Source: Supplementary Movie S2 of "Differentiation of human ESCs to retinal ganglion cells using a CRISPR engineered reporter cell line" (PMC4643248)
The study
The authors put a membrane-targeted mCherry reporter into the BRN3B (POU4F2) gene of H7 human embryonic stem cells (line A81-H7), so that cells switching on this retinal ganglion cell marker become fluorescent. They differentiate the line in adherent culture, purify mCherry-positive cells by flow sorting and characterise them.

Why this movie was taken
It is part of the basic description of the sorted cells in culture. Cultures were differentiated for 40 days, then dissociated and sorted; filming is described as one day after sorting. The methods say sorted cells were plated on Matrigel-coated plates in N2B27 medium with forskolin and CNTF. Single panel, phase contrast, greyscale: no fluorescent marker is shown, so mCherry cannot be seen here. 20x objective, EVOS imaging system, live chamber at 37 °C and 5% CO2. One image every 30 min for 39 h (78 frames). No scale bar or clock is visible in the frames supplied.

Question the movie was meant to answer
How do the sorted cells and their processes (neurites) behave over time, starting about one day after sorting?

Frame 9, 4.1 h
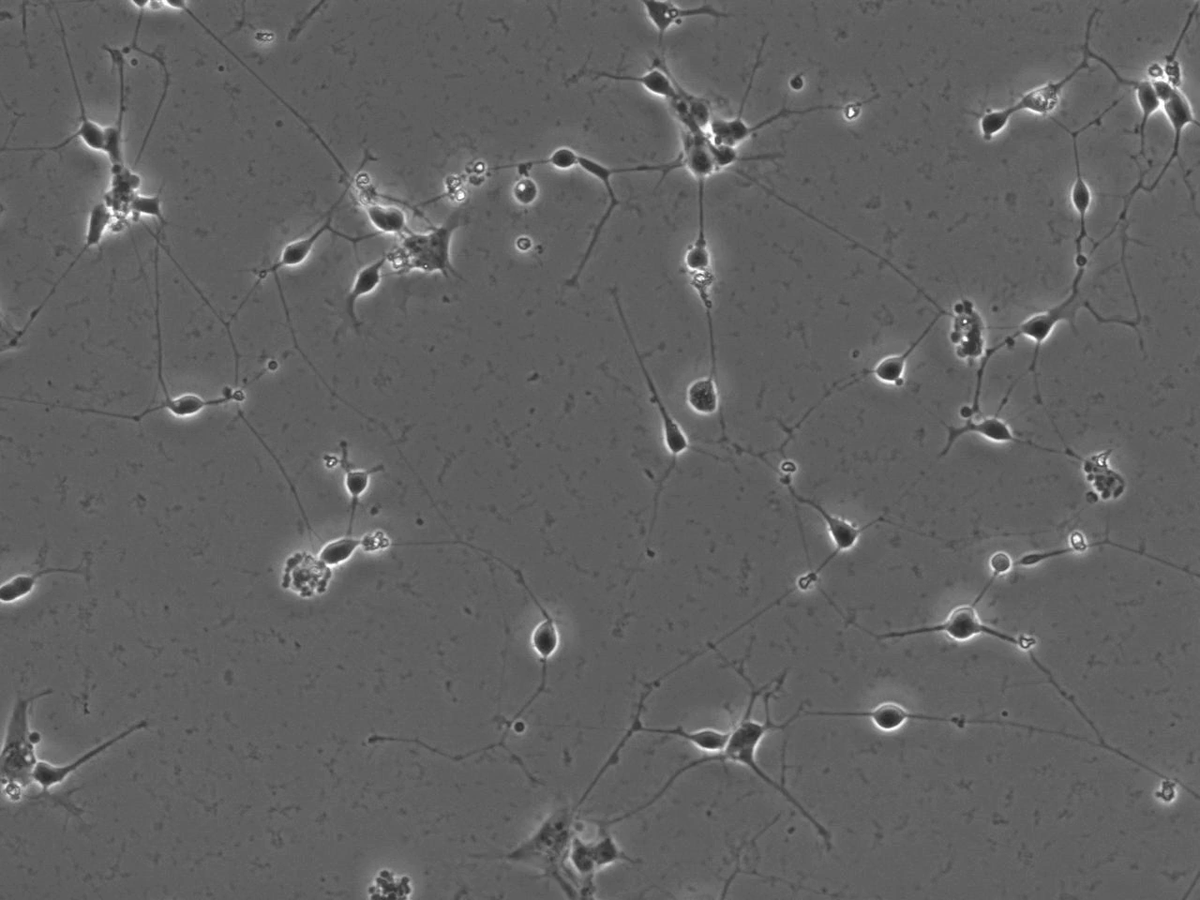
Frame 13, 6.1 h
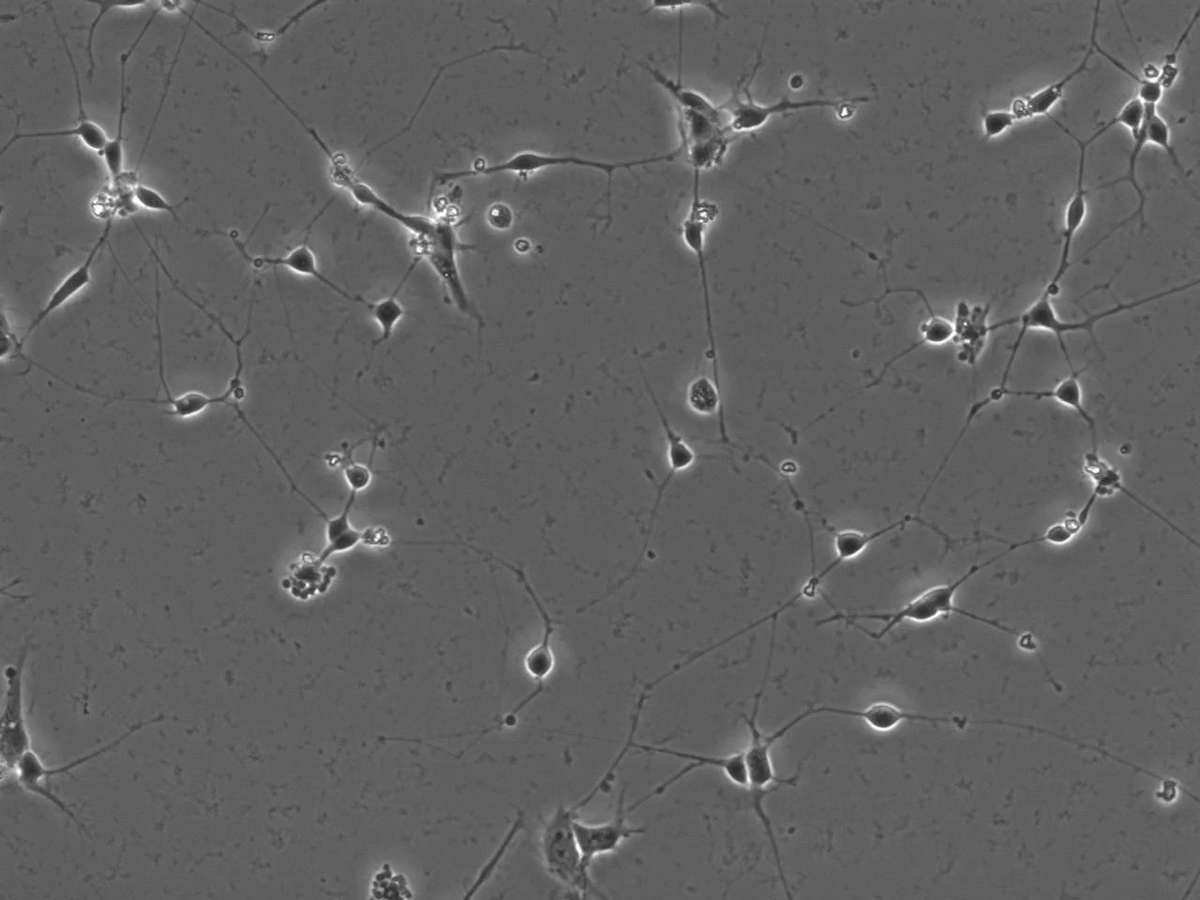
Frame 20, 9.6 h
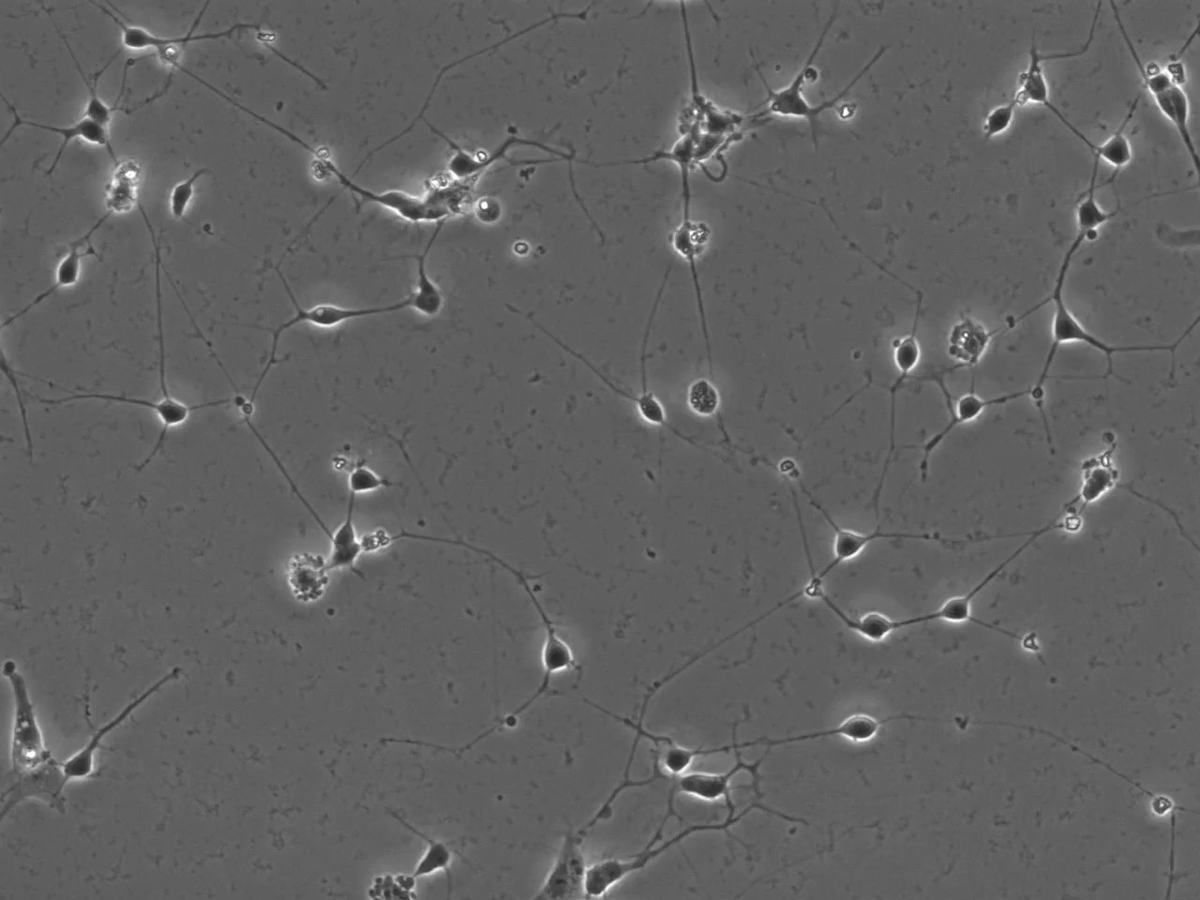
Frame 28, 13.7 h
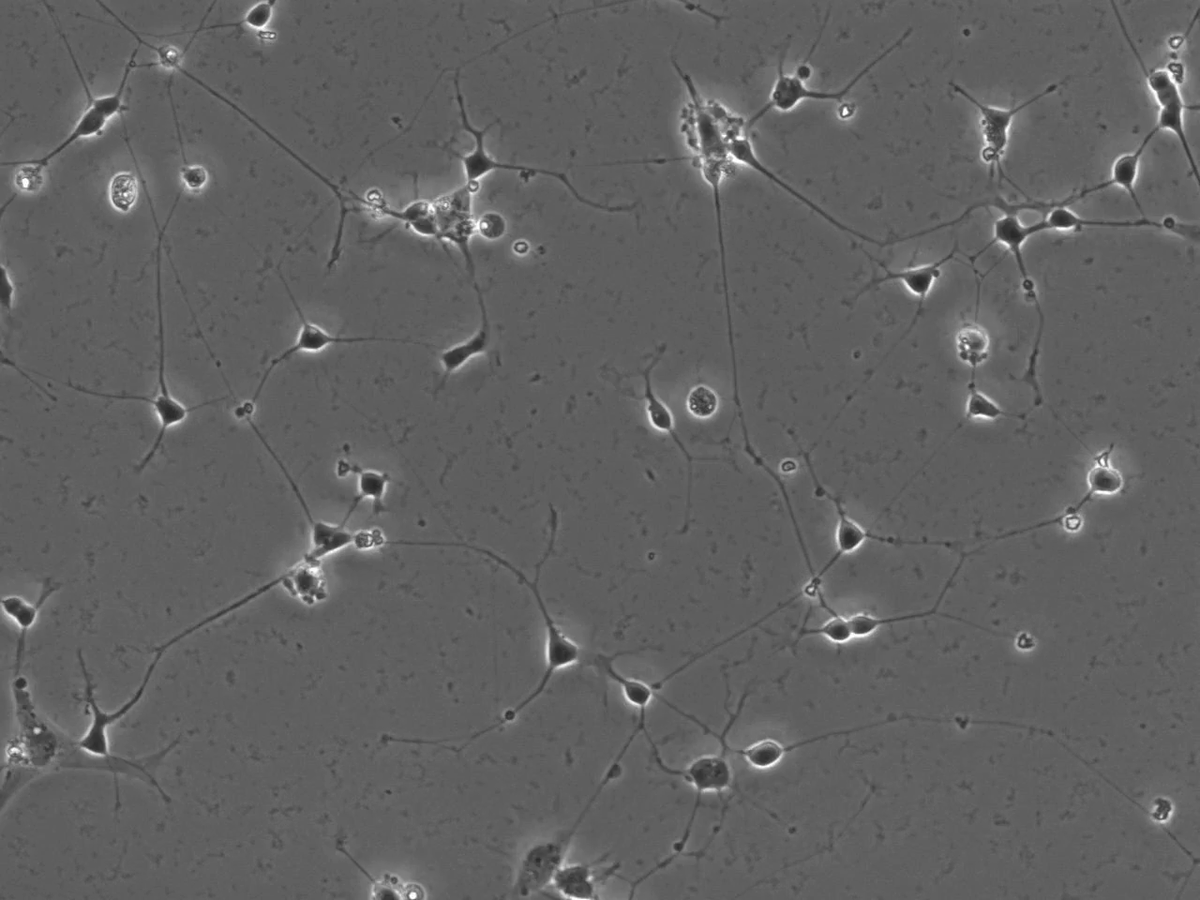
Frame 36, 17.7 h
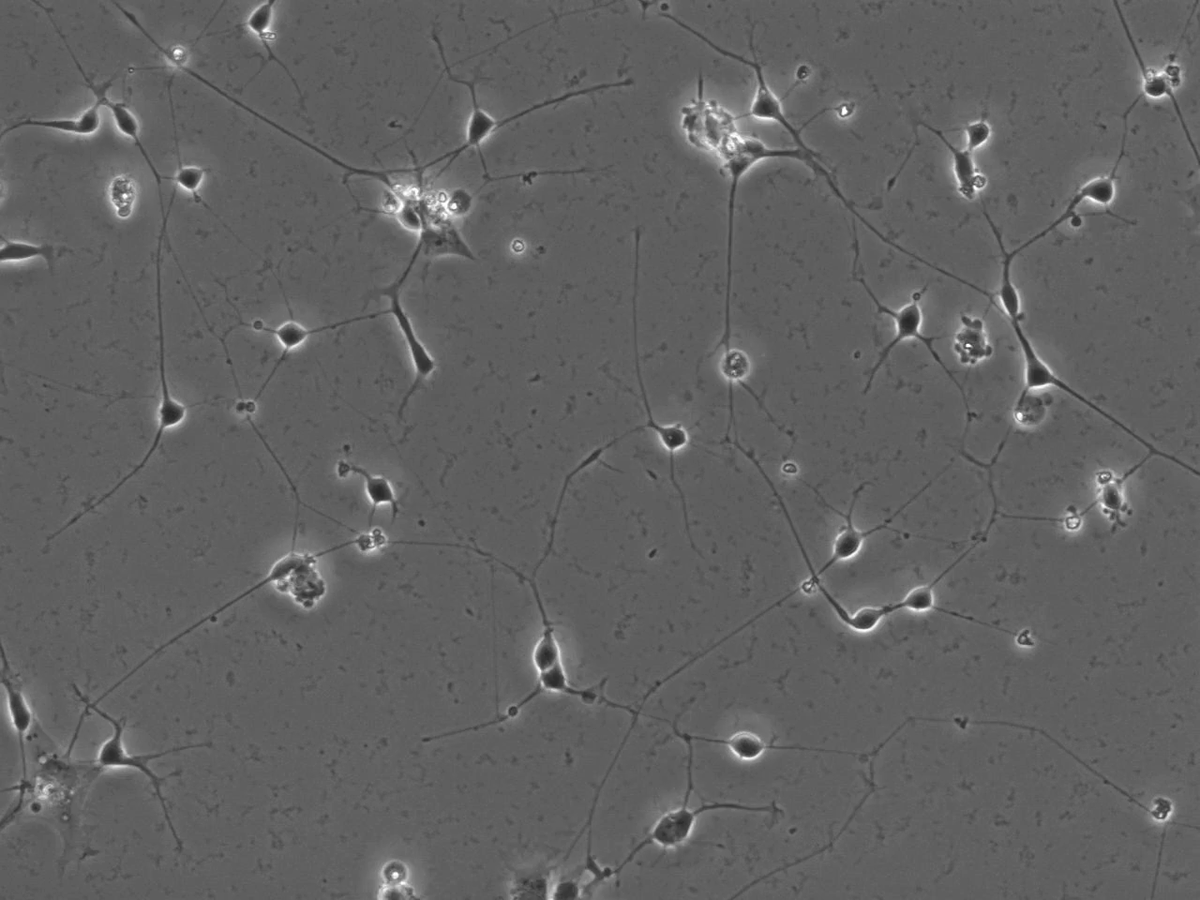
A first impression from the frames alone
Places where a soma once rested stay as fixed corners of the network after the soma leaves. Seen: the right partner of the left-hand pair sits at the small node at 0–1 h and leaves by 2–3 h, but neurites from several directions keep meeting there. By 36.5 h the small debris has also left that point and lies beside the somata, yet the neurite corner stays in nearly the same place to 39.0 h. In the lower chain, a soma rests at the bend for many hours (for example 9.6–30 h). When both somata slide up their line (33.4–39.0 h), a sharp V stays behind. Known: a cable under tension should straighten unless something holds the corner. Inference: a resting soma may leave a local adhesive footprint (deposited matrix, membrane remnants or a matured adhesion) that later becomes a network vertex. Where cells once paused would then shape the later wiring. The notes mention one pinned bend but not this shared link to former soma positions.

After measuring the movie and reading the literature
Neurite corners are anchored beside cells, not underneath
Two bends in a network of young human retinal neurons do stay put after nearby cell bodies move off, but both are points of a neurite beside the cell rather than its resting place, and none of 37 places that cell bodies had rested in and left had a listed bend within about one cell width (20 pixels).

The cause cannot be tested here: adhesion, tension and matrix are not imaged. What can be tested is whether network corners fall where somata once rested, and that test came out null.

Young retinal neurons shuttle along taut processes in this culture, and two named corners do stay after somata leave (2 of 2). The left one holds within about 3 px over frames 56-75; the lower V holds within 1 px over frames 74-77, though it is bare for only 2-3 h. Drift and splicing do not explain this.

Neither corner is a long resting place (0 of 2). The left one is a knot at the foot of a neurite, seen beside the soma from frame 2; the detected soma never covers the final point before frame 65. Debris wanders off while the knot holds. In the lower chain the long rest at 9.6-24 h was 20-39 px away. The corner arises around frames 50-52 as a bend in the process left of the soma and later shows a splayed foot. A soma then lies over or beside it intermittently in frames 53-71, so some contribution remains possible. But a dark L-shaped mark, with a neurite already kinked on it, was there in frames 2-12 before any soma arrived.

Across Movie S2, 7 of 20 hand-listed corners had soma time nearby, against 0.27 expected from shifted points (p=0.28); current somata score 0.70. Along the same neurites, 4 of 17 corners against 0.18 (p=0.23). Conversely, 0 of 37 vacated resting places had a listed corner within 20 px. Looser automated tests did favour the soma link, but their corners are largely misdetected speck chains. In S3, the one corner followed formed with no detected soma centroid nearer than 22 px.

The better correlate is the coating: 16 of 17 corners lie within 4 px of a dark speck, against about half of points along the same neurites, and 15 of 17 with specks mapped from the first ten hours. The list was not blind, and residual neurites may inflate both rates, so this is a lead in one movie.

The ordinary account is local neurite anchorage that a soma can hide and then expose. The source paper reports only dynamic neurites; its figures of sorted cells are static. Tension, point contacts and static zipper vertices are known, as are epithelial footprints. Nothing new is established.

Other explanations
1. Soma-deposited footprint (first reader). For: soma over or beside site 2 intermittently in frames 53-71; 7 of 20 corners had soma time nearby; slight non-significant excesses (0.35 vs 0.27; 0.24 vs 0.18; 0.27 vs 0.14, n=15, p=0.13); the first automated comparison showed excesses in most time windows (p 0.001-0.28) and a check gave 0.24 vs 0.09 (S2) and 0.08 vs 0.01 (S3), p<0.001. Against: a check lists are dominated by 100-170 degree misdetections of speck chains and lack same-track matching; the matched tests are null; 0 of 37 vacated dwell sites carry a listed corner within 20 px; site 1 was never covered by the detected soma. About 6%.
2. Zipper vertex or third fine neurite balancing tension. For: several neurites meet at site 1 early; zippering occurs in culture. Against: late site 1 has two clear arms plus faint stubs; site 2 two arms and a foot. About 10% as main cause.
3. Debris holding the corner. Against at site 1: debris leaves, knot stays. About 2%.
4. Drift, focus or splice artefact. Against: corners fixed in the registered stack. About 2%.

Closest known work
Nearest opened: PMC4699001, axon zippering; vertices set by tension, axon-axon adhesion and substrate friction, in olfactory explants on laminin. Same: vertices under tension become static. Differs: axon-axon contacts, no soma history.
PMC8807500 (opened in part): review of neurite traction, tension and substrate adhesion; same general mechanism.
PMC10376711 (opened in part): integrin point contacts anchor growth cones to matrix; growth cones rather than corners.
PMC8257581 (opened in part): MDCK cells leave long-lived fibronectin/laminin footprints that steer later movement; same as the proposed idea, but epithelial, tested on conditioned substrates, no neurites.
Opening of abstract only: PMC10431708 (fibroblast tracks), PMC9786993 (migrasomes), PMC3062553 (adhesion release near the soma).
Left as new: nothing established. The only remainder is an unblinded co-location of neurite corners with coating specks in one movie.

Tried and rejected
Loose automated corner detection: significant excess of past soma at corners and of specks, but the lists are full of false corners; rejected though it favours the first reader on soma history. Stricter detection: 15 and 12 corners, gallery shows false ones; weak evidence only. Speck test with an unmasked all-frame median (0.75 vs 0.31) replaced by masked, same-neurite and early-frame versions. Soma segmentation misses some elongated somata and single-frame distances jump; positive control 0.70. The corner list is one person's choice and not blind, and it omits corners hidden by somata or halos, which lowers the converse count. Searches found no paper on neurite corners at former soma sites.

